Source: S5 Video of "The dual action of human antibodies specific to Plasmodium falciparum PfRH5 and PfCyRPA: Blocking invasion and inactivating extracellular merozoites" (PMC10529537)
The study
The authors film live blood-stage Plasmodium falciparum with human red blood cells, in the presence of monoclonal antibodies against two parasite proteins, PfRH5 and PfCyRPA, which belong to a complex needed to enter red blood cells. They compare the behaviour and timing of parasites with those in a control antibody against Ebola virus (EBL 040).

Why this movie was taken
It is the example for the anti-PfCyRPA antibody Cy.009 (whole IgG) at 200 μg/mL, the higher of two doses filmed. The parasites are the 3D7 line; the movie covers the release (egress) of merozoites, the invasive form, from a schizont. Single greyscale panel, 232 by 232 pixels, with no fluorescent marker described. The printed clock, partly cut off, runs from about -3 s to about 9 min 59 s; its zero point is not explained. Playback is 10x live speed. No scale bar is given. White and black arrows were added by the authors to point out selected parasites.

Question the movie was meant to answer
In the presence of Cy.009, what do released merozoites do, do they enter red blood cells, and does the appearance of parasites or red blood cells change over time?

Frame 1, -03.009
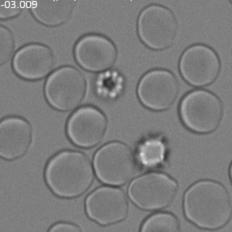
This is a late *Plasmodium falciparum* schizont about to meet uninfected red cells, with an antibody in place to disrupt entry. The schizont is the rosette-like body near the upper red cells. Its merozoites are already separate, showing as refractile beads around a dark centre that is most likely haemozoin, the crystal left from digested haemoglobin. The beads still form a compact cluster and no free merozoites are visible, so egress has not happened yet. If the clock's zero marks egress, it is seconds away.

In other work, egressing merozoites rupture the vacuole and host membranes, attach to nearby red cells and deform them. PfRH5, held in a complex with PfCyRPA and PfRIPR, then engages basigin. A tight junction forms, the merozoite enters within tens of seconds, and the host cell often crenates before recovering. Cy.009 binds PfCyRPA, so the test is which of these steps still occur.

The surrounding red cells have smooth outlines and no visible parasites, giving a clean baseline for deformation or crenation. The second small, refractile body, with a knobbly margin and no obvious pigment, could be a crenated, rounded red cell or an out-of-focus schizont; this frame cannot decide.

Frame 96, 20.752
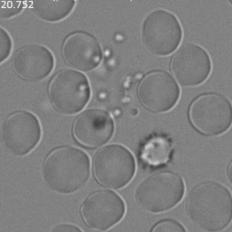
The schizont has ruptured and released its merozoites, so Cy.009 did not stop egress here. The cluster is already breaking apart by 0.8 s, which supports clock zero marking egress. Over the next 20 s the merozoites separate and spread among the neighbouring red cells. The initial burst is probably driven by stored pressure and membrane recoil, with later spreading by diffusion and flow.

Several merozoites now lie over or against the two nearest upper-left red cells, and one sits at the rim of the cell below. Overlap alone cannot distinguish attachment from a parasite lying above the cell. No lasting deformation, crenation or convincing entry is visible, but it is too early to call this a block.

The dark smudge over that lower cell is probably the discarded haemozoin-containing residual body: it drifted there from the egress site, so it is not an invaded parasite. The second refractile body stays intact and spiky, favouring a pre-existing crenated red cell.

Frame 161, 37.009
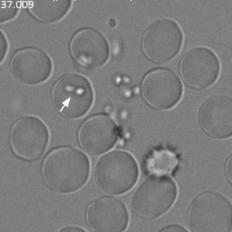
Merozoites are staying among the red cells and still touching them about 37 s after egress, but none has convincingly entered. On the arrowed cell, one refractile merozoite shifts from near the rim toward the middle, and by 29.5 s a second lies beside it. The two keep changing position relative to each other and to the cell, yet stay over it. This fits loose, reversible surface contact, although parasites lying just above the membrane would look similar. Neither shrinks into the cell, and the cell stays round, without a deep dimple or crenation.

The residual body slides from over the lower red cell to its rim, supporting an extracellular position; merozoites gather there. That rim looks slightly angular, but overlap prevents calling it deformation.

In other work, blocking the PfRH5 complex lets merozoites contact red cells but stops them before tight-junction formation. The behaviour here is compatible with that, but slow or unproductive contacts also occur without antibody, so later frames must decide.

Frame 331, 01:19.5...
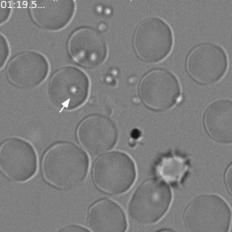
The merozoites keep meeting red cells without visibly entering any, now about 80 s after egress. On the arrowed cell, refractile parasites keep changing position and number; two are still distinct at 72 s and one at 79.5 s. The loss of the second need not be entry, since it could have detached or be hidden behind its neighbour. That cell's edge looks pinched beside a merozoite group at 44.5 s but is rounded again by 51 s, possibly a brief, weak deformation.

Another red cell to the right gains a merozoite over its face at 58 s, then one at its far rim by 66 s that stays there. If it is the same parasite, it slid or rolled over the surface, arguing against a fixed tight junction. No cell newly crenates.

The residual body floats free with a few merozoites attached, confirming it is extracellular. Other merozoites stay clumped between cells, through incomplete dispersal or possibly IgG cross-linking. A PfRH5-complex block is becoming more plausible, but late entry remains possible.

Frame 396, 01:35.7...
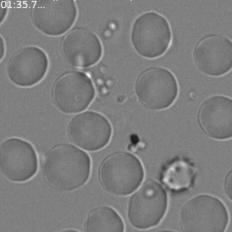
Merozoites can still indent a red cell in the presence of Cy.009, because a sharp notch forms at the near rim of the right-hand cell at 93.2 s, where a parasite had been resting through 92 s. The rim is rounded again by 94.5-95.7 s, with only a faint body just off it. This is the clearest deformation so far, and it suggests the parasite's attachment and motor machinery still works, though the push does not lead to visible entry. The parasite at that cell's far rim also lets go after about 30 s, so its contact was reversible.

On the arrowed cell, the refractile merozoite stays bright until 84.5 s, then within about a second it is gone and a small, faint ring-like spot lies over the cell, persisting to 95.7 s. This could be the end of an end-on entry, or a parasite tilted or out of focus on the surface. No crenation has followed yet, so it stays a candidate and my earlier lean toward a complete block is weaker. In other work, internalisation takes about 10 s and crenation starts on average 31-38 s after it ends (PMC4344246), so the absence of crenation does not yet count against entry. Other merozoites stay clumped or attached to the residual body.

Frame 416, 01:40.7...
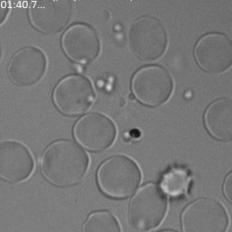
Merozoites keep engaging red cells repeatedly without clear entry about 100 s after egress. The right-hand cell is notched again at 97.0-98.2 s, at the same near rim, with a parasite pressed into the notch. It rounds up within a few seconds, leaving a small parasite-like body at its edge. Such repeated, short-lived indentation suggests active attachment that fails to mature into a tight junction. In other work, merozoites deform red cells as strongly as normal when PfRH5 is blocked but do not enter (PMC4344246), which is what Cy.009 would do if it blocks the PfRH5 complex, although one cell cannot prove that.

On the arrowed cell, the faint spot stays in roughly the same place but now looks dark, and a separate refractile merozoite appears beside the rim. The focus has shifted, so the spot's change in contrast is not evidence of development. With no crenation, it remains an entry candidate.

Elsewhere, a merozoite travels most of the length of the oval red cell in 5 s, by drifting, rolling or gliding, so it is not anchored. Other merozoites remain clumped, held between two red cells or on the residual body.

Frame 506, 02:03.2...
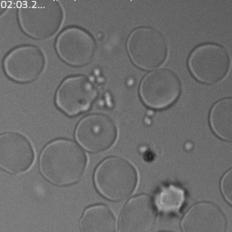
The red cell holding the entry candidate is now crenating, the strongest sign so far that one merozoite got in despite Cy.009. Its outline turns angular from about 105-107 s and is clearly polygonal, with an indented margin, by 117-123 s, while its other neighbours stay smooth. The small dark spot has stayed with this cell through drift and focus changes, as an internalised parasite would. The lag is about 20 s from the suspected entry at 84-86 s, at the short end of the 20-60 s range in other work, where crenation was absent when PfRH5-basigin binding was blocked, despite vigorous deformation (PMC4344246). Crenation therefore suggests that this merozoite passed the step Cy.009 is meant to block.

Entry is now probable rather than proven: several merozoites crowd this cell's rim and could be pulling it out of shape, and crenation also follows attempts stopped later, at the tight junction.

The right-hand cell has recovered its round shape without crenating, with two merozoites just off its rim, so its indentations appear unproductive. Other merozoites remain outside, in loose groups or near the residual body. Inhibition therefore looks incomplete, not absolute.

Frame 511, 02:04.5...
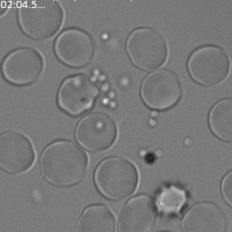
The crenating red cell holds its distorted shape over this 1.3 s, and the small dark spot stays with it as the cell shifts slightly, consistent with an internalised parasite. Most of the merozoites crowding its near rim now sit a little apart from it, yet the margin stays angular and indented. Red cell membranes normally recoil within a fraction of a second once a pull is released, so this weakens the idea that the merozoites are tugging it out of shape and favours a change in the cell itself, probably ion and water imbalance. One refractile body still overlies the cell and others remain close, so traction and aborted invasion are not excluded.

No new entry is visible. The merozoite over the cell below stays refractile and shifts only slightly, without a dimple, and the pair by the right-hand cell leaves its rim round. More distant red cells only drift and stay smooth, so crenation remains specific to the heavily contacted cell.

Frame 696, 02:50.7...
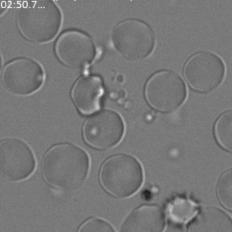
The probable host cell is crenating more deeply, about 85 s after its suspected invasion. Its margin folds into a thick, notched edge and its outline narrows sharply between about 150 and 157 s, while its lower neighbour keeps its width. Loss of potassium, chloride and water after calcium entry would probably produce this. The outline then widens and narrows again within seconds, so tilting exaggerates part of the narrowing. The dark spot stays with the cell until about 154 s, then can no longer be distinguished near the folded edge. Continued distortion after most of the merozoites have moved off supports a change in the cell itself, but invasion remains probable, not proven.

Merozoites lodge between this cell and its upper neighbour from about 132 s and remain there, a more persistent contact than most earlier ones. The neighbour does not crenate and shows no clear entry. The refractile merozoite over the lower cell keeps shifting position, so it is not fixed at an entry site, and the right-hand cell remains round. Most parasites are still outside about 170 s after egress, consistent with strong but possibly incomplete inhibition by Cy.009.

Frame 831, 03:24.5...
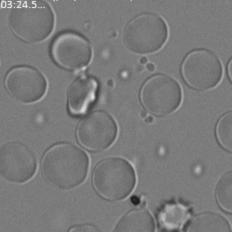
The probable host cell is still losing shape about two minutes after its suspected invasion, while contacts elsewhere come apart without visible entry. By about 200 s it is roughly a quarter narrower than at about 100 s, its folded margin has thickened, and it has not recovered, while its lower neighbour keeps its size. This fits continuing water and ion loss, though rotation adds to the narrowing, which fluctuates within seconds.

The parasite-like spot reappears inside the folded margin, dark at 172 s and ring-like at 177-178 s. A second, separate body lies just outside the cell in those same frames, touches the fold at 179-182 s and stands clear of it by 187 s. The outer one is a merozoite whose contact failed. Because both are visible together, the inner one is not explained by it, and internalisation remains the best reading. The inner spot is then hidden by the fold.

Merozoites still bridge this cell to its upper neighbour after more than 70 s. That neighbour shows stronger edge shading, probably from tilt, but does not crenate. The merozoites on the left and lower cells are gone by 177 s, leaving both cells smooth, which suggests detachment. A pair lingers beneath the right-hand cell without indenting it. Cy.009 therefore appears to permit attachment but leave most contacts unproductive.

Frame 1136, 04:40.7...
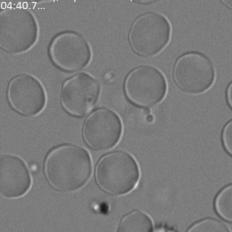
The crenated red cell is recovering, and it now looks like a genuine host cell. Its narrowed body widens and its folded, notched margin opens mainly from about 227 to 247 s, when its width is back near the value before crenation. It remains slightly angular. Calcium is probably being pumped out and ions and water rebalanced, although some of the widening could be rotation. In other work, cells crenated by merozoites stopped at the tight junction often failed to recover quickly, whereas invaded cells recovered within minutes (PMC4344246), so recovery favours completed entry. As the fold opens, a small dark, ring-like body comes into view within the outline from about 234 s, and by 258-281 s it sits near the lower margin. This fits a young intracellular parasite, though a merozoite resting on the surface is still not fully excluded.

Other contacts remain unproductive. The merozoites bridging this cell to its upper neighbour come loose at about 258-264 s as refractile bodies cross the host's face, and the upper neighbour is left smooth. Merozoites over the lower cell at 230-252 s are gone by 257 s. Beneath the right-hand cell, a thin link seen between the rim and a parasite at 275-277 s resolves by 280 s into a second merozoite at the rim: two parasites held together there without visible entry.

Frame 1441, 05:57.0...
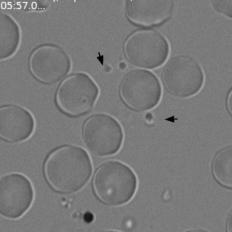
One merozoite has very probably become a young intracellular parasite despite Cy.009, while the others, still outside about six minutes after egress, may be starting to change form. The ring-like body stays near the same lower margin of the formerly crenated cell from 293 to 357 s, through focus changes and host reshaping. The host remains broad but keeps a corner on its right margin, so recovery of its ion balance and membrane skeleton is probably still incomplete.

The authors' black arrows mark extracellular parasites from about 313 s. The pair beneath the right-hand cell now sits as two dark, rounded bodies that turn around each other without indenting the cell; one looks irregular at times from about 346 s. In the companion film at a lower Cy.009 dose, the authors report that shut-out merozoites spin and begin turning into pseudo-rings, ring-like forms outside any red cell, about 4 min after egress. The arrows probably mark the same process here. Darkening alone does not show it, because focus and orientation also switch merozoites between dark and refractile; a lasting change of shape would. Merozoites over the middle cell at 293-305 s are gone by 319 s, leaving it smooth, and one overlies the lower-right cell at 357 s without crenation.

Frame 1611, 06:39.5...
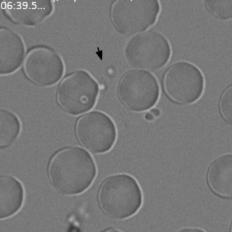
The parasite in the formerly crenated cell now looks established as an early intracellular form. It is a crisp ring by 365 s and keeps its place near the lower margin through 399 s as the host drifts, while the free merozoites shift around. The sharper rim may be partly focus, so it does not by itself show growth. The host keeps its right-hand corner, so its shape recovery has stalled or is very slow.

The other merozoites remain outside. The arrowed ones near the middle cells flip between dark and refractile within a second or two, as spinning or tumbling parasites would, and at times look small and irregular rather than round. One body of the pair by the right-hand cell becomes wedge-shaped at 375-383 s while its partner stays round. These could be first steps toward the pseudo-ring form that the authors' arrows probably mark, but each lasts only seconds, so a lasting transformation is not yet shown. In the companion control film, free merozoites stay compact spots through these minutes. One merozoite wanders from the middle cell to the infected host's corner by 399 s, but the corner was there before it arrived. The pair does not indent the right-hand cell. The merozoite over the lower-right cell is gone by 365 s, leaving no visible parasite inside. Six and a half minutes after egress, inhibition by Cy.009 looks strong but incomplete.

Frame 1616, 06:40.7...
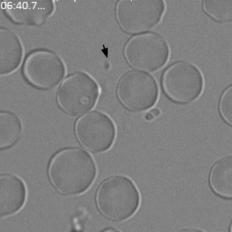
No new invasion step is visible over this 1.2 s. The ring-like parasite keeps its place near the lower margin of the formerly crenated cell, and the host keeps its right-hand corner. The ring only looks fainter as focus shifts across the field, so this is not a sign of degeneration.

The merozoite at that corner no longer stands out as a separate body, leaving a bright thickening of the rim. It has probably settled against the membrane or moved out of the focal plane. Entry normally takes many seconds, and no dimple or internal body appears here, so its disappearance alone should not be counted as a second invasion.

The arrowed merozoite shifts slightly and changes from a refractile bead to a dark, elongated body. Such a fast change fits tumbling or defocus of a free, unanchored cell better than a change of form. The pair by the right-hand cell stays outside, and that cell remains round.

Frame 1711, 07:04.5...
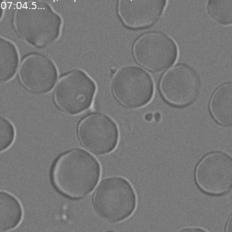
The merozoite at the infected cell's corner had not entered. It stands out again as a separate refractile body outside the membrane at 404 s, floats free by 412-421 s, and touches the same cell's lower right margin by 424 s. Its contact is therefore reversible, with no tight junction. The host keeps its angular right side while this merozoite is away, so the shape reflects the cell itself, probably incomplete ion or membrane-skeleton recovery, rather than pulling. Its ring holds position and stays distinct, as expected for an intracellular parasite.

The arrowed merozoite drifts onto the near rim of the right-hand cell without indenting it, and that cell pulls away from the dark pair, which remain together, perhaps stuck or cross-linked by IgG. One of the pair draws out into a teardrop at 423-424 s while its partner stays round. This may be an early step toward a pseudo-ring. Another merozoite touches the large lower red cell at 412-421 s, then is off it by 424 s.

An angular red cell drifting in at the upper left carries a refractile body on its lower margin. It could be another crenating cell, but no internal ring is visible and its history is off-field.

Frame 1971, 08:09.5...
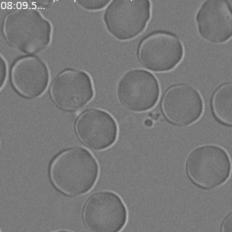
One of the merozoites left outside is changing form, about seven to eight minutes after egress. In the pair by the right-hand cell, one body is a teardrop at 424-432 s, a bent rod at 436-445 s, two joined lobes from about 455 s, and a small chain of beads with thin links by 487-489 s. No third parasite is seen to join, and its partner beside it stays round and dark, so focus does not explain the change. This matches the pseudo-rings the authors report in companion films, while free merozoites in the control film stay compact. In other work, the merozoite becomes amoeboid within minutes after invasion, using factors it already carries (PMC12116788); here the same programme probably starts without a host cell.

The intracellular ring keeps its place near the host's lower margin from 424 to 489 s; it fades or darkens at 446-457 s with focus, then reappears unchanged. The host keeps an angular right side.

A free merozoite touches the right-hand cell's near rim at 429-433 s, becomes drawn out and irregular at 450-459 s, and one lies off the infected cell's right side at 460-468 s. By 489 s one sits between that cell and its lower neighbour. If this is one parasite, it is passing between cells without anchoring. No contact leaves a new ring. Cells near the upper edge also look scalloped or angular without a visible ring, so outline alone is weak evidence of invasion.

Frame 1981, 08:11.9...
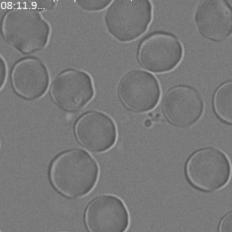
The merozoite between the infected cell and its lower neighbour fails to anchor to either. Over 2.4 s it leaves the neighbour's rim, passes along the infected cell's lower edge and ends just outside it as a blurred refractile body, while a small gap opens between the two red cells. Drift or flow probably carries it, because neither membrane is pulled or dimpled, as expected without a tight junction. This supports the earlier suggestion that it was passing between cells.

The ring-stage parasite keeps its place near the host's lower margin. It looks brighter by 492 s, but red cell rims change contrast over the same seconds, so this is focus rather than development. The host keeps its angular right side.

Beside the right-hand cells, the transformed parasite keeps its beaded shape next to its round, dark partner, without indenting either red cell. The two forms sit side by side in the same focal plane, so they differ in shape and not just in focus: one merozoite has reorganised outside a host while its sibling has not. No new entry or crenation is visible.

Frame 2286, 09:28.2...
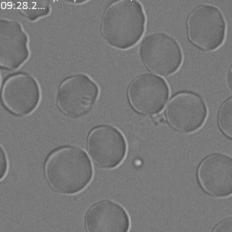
Parasites outside and inside a red cell both look amoeboid now, while no second entry is seen. The beaded pseudo-ring by the right-hand cells spreads into a small, shifting web of beads and thin processes that reaches toward both rims by 553-568 s without dimpling either. The authors' arrow marks it at 513-519 s. Its round partner stays beside it until about 540 s; a refractile body emerges at the clump at 543-546 s and drifts off as a round, dark merozoite by 549 s, probably that partner, so it has apparently kept the merozoite form.

The intracellular parasite also changes shape. Its ring gives way to two bright lobes from about 500 s, still near the lower margin at 530 s, compressed toward the right margin at 556 s and replaced by several short streaks at 564-568 s. In other work, young parasites switch freely between amoeboid and spherical forms (PMC12116788), which could explain this; tilt or focus on folds in the host membrane could also produce the streaks.

Another merozoite briefly overlies the large lower cell at 530 s, leaving no visible ring. The upper-right cell turns polygonal without a visible parasite, so some crenation is probably not invasion-related, and the host's lasting corner may partly reflect this.

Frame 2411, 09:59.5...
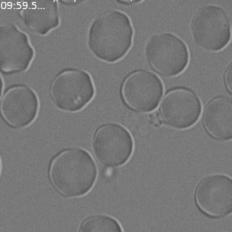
The probable intracellular parasite persists to the end of the film, ten minutes after egress, and no second entry is visible. In its host, the streaks gather into a compact spot by about 578 s, lengthen again at 590-594 s, then become a small paired body near the same lower margin. This back-and-forth argues against parasite breakdown; it fits an amoeboid young ring, although tilt or focus on membrane folds could contribute. The host stays broad but angular, so it never regains a smooth outline on film.

The pseudo-ring beneath the two right-hand cells keeps its beads and thin links to the end, loosening and regrouping without denting them, so its transformation has lasted more than two minutes. A free body, probably an untransformed merozoite, stays round as it switches between refractile and dark; by 599 s it, or another, touches a lower cell's rim without dimpling it.

Overall, with Cy.009 merozoites still egress, contact and sometimes deform red cells, but most contacts fail. This fits a block before tight-junction formation, with one probable escape, and at least one shut-out merozoite turns into an extracellular pseudo-ring. Judging the strength of the block needs the control and replicate egresses.

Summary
A *P. falciparum* schizont ruptures at about 0 s and its merozoites disperse among neighbouring red cells. In other work, the PfRH5-CyRPA-RIPR complex engages basigin, leading to tight-junction formation and entry. With Cy.009 present, contact persists but mostly fails. Merozoites shift over red cell surfaces from about 20 s and notch the right-hand cell at 93 and 97 s, suggesting a working motor, yet they come away and that cell stays round. One merozoite probably escapes the block: its refractile body vanishes from the arrowed cell between 84.5 and 86 s, leaving a small ring-like spot. That cell turns angular from about 105 s, is roughly a quarter narrower by about 200 s, probably through ion and water loss with some tilt, and is broad again by about 247 s. The ring stays inside it and becomes lobed and amoeboid-looking from about 500 s. Outside, at least one merozoite loses its round form from about 424 s, becoming lobed, then a beaded, branched pseudo-ring that lasts to the end.

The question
Released merozoites disperse, touch and sometimes indent red cells, but most contacts are reversible and produce no visible entry. One entry is very probable: the sequence of spot, crenation, recovery and persistent ring supports it, although the entry itself was not resolved. Appearance changes in three ways. The host crenates strongly and regains its width but stays angular. The parasite inside forms a ring. Outside, free merozoites flip between refractile and dark with focus or spinning, and at least one transforms into a pseudo-ring, while others stay round. The authors mark extracellular parasites from about 313 s; a lasting change of shape is clear only from about 7 min. This fits strong but incomplete inhibition before tight-junction formation; attributing it to Cy.009 requires the EBL 040 control and replicate egresses.

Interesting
1. Slow entry. Merozoites were over the future host from about 20 s, but probable entry came only at 84-86 s. Without antibody, pre-invasion averages 9-13 s (PMC4344246). Partial PfCyRPA blockade may prolong the step before junction formation. Confidence is low, because parasite identity is uncertain. Test: track labelled merozoites across antibody doses, with a calcium dye to time basigin engagement.

2. Ring-like development outside a host. A shut-out merozoite takes on a beaded, branched form, as in the companion films with lower-dose Cy.009 and with Cy.009 plus R5.008, while free merozoites in the one control film examined stay compact. In other work, the change to an amoeboid form after invasion uses factors already in the merozoite (PMC12116788), so the programme may start without entry. Whether the antibody triggers it is unknown. Test: score free-merozoite shape over time with control IgG, Cy.009 IgG and Fab, and with an entry block acting at the tight junction.

3. Crenation as a readout of the blocked step. In other work, crenation is absent when PfRH5-basigin is blocked, but present, and often slow to reverse, when the tight junction is blocked (PMC4344246). Here the probable host crenates and regains its width, while the notched right-hand cell does not crenate, which fits one parasite passing the block and the other not. The remaining angularity is within the reported 5-10 min of crenation, and uninvaded cells also become angular, so it need not mean a defect. Test: compare invaded, contacted and untouched cells using calcium and volume imaging.

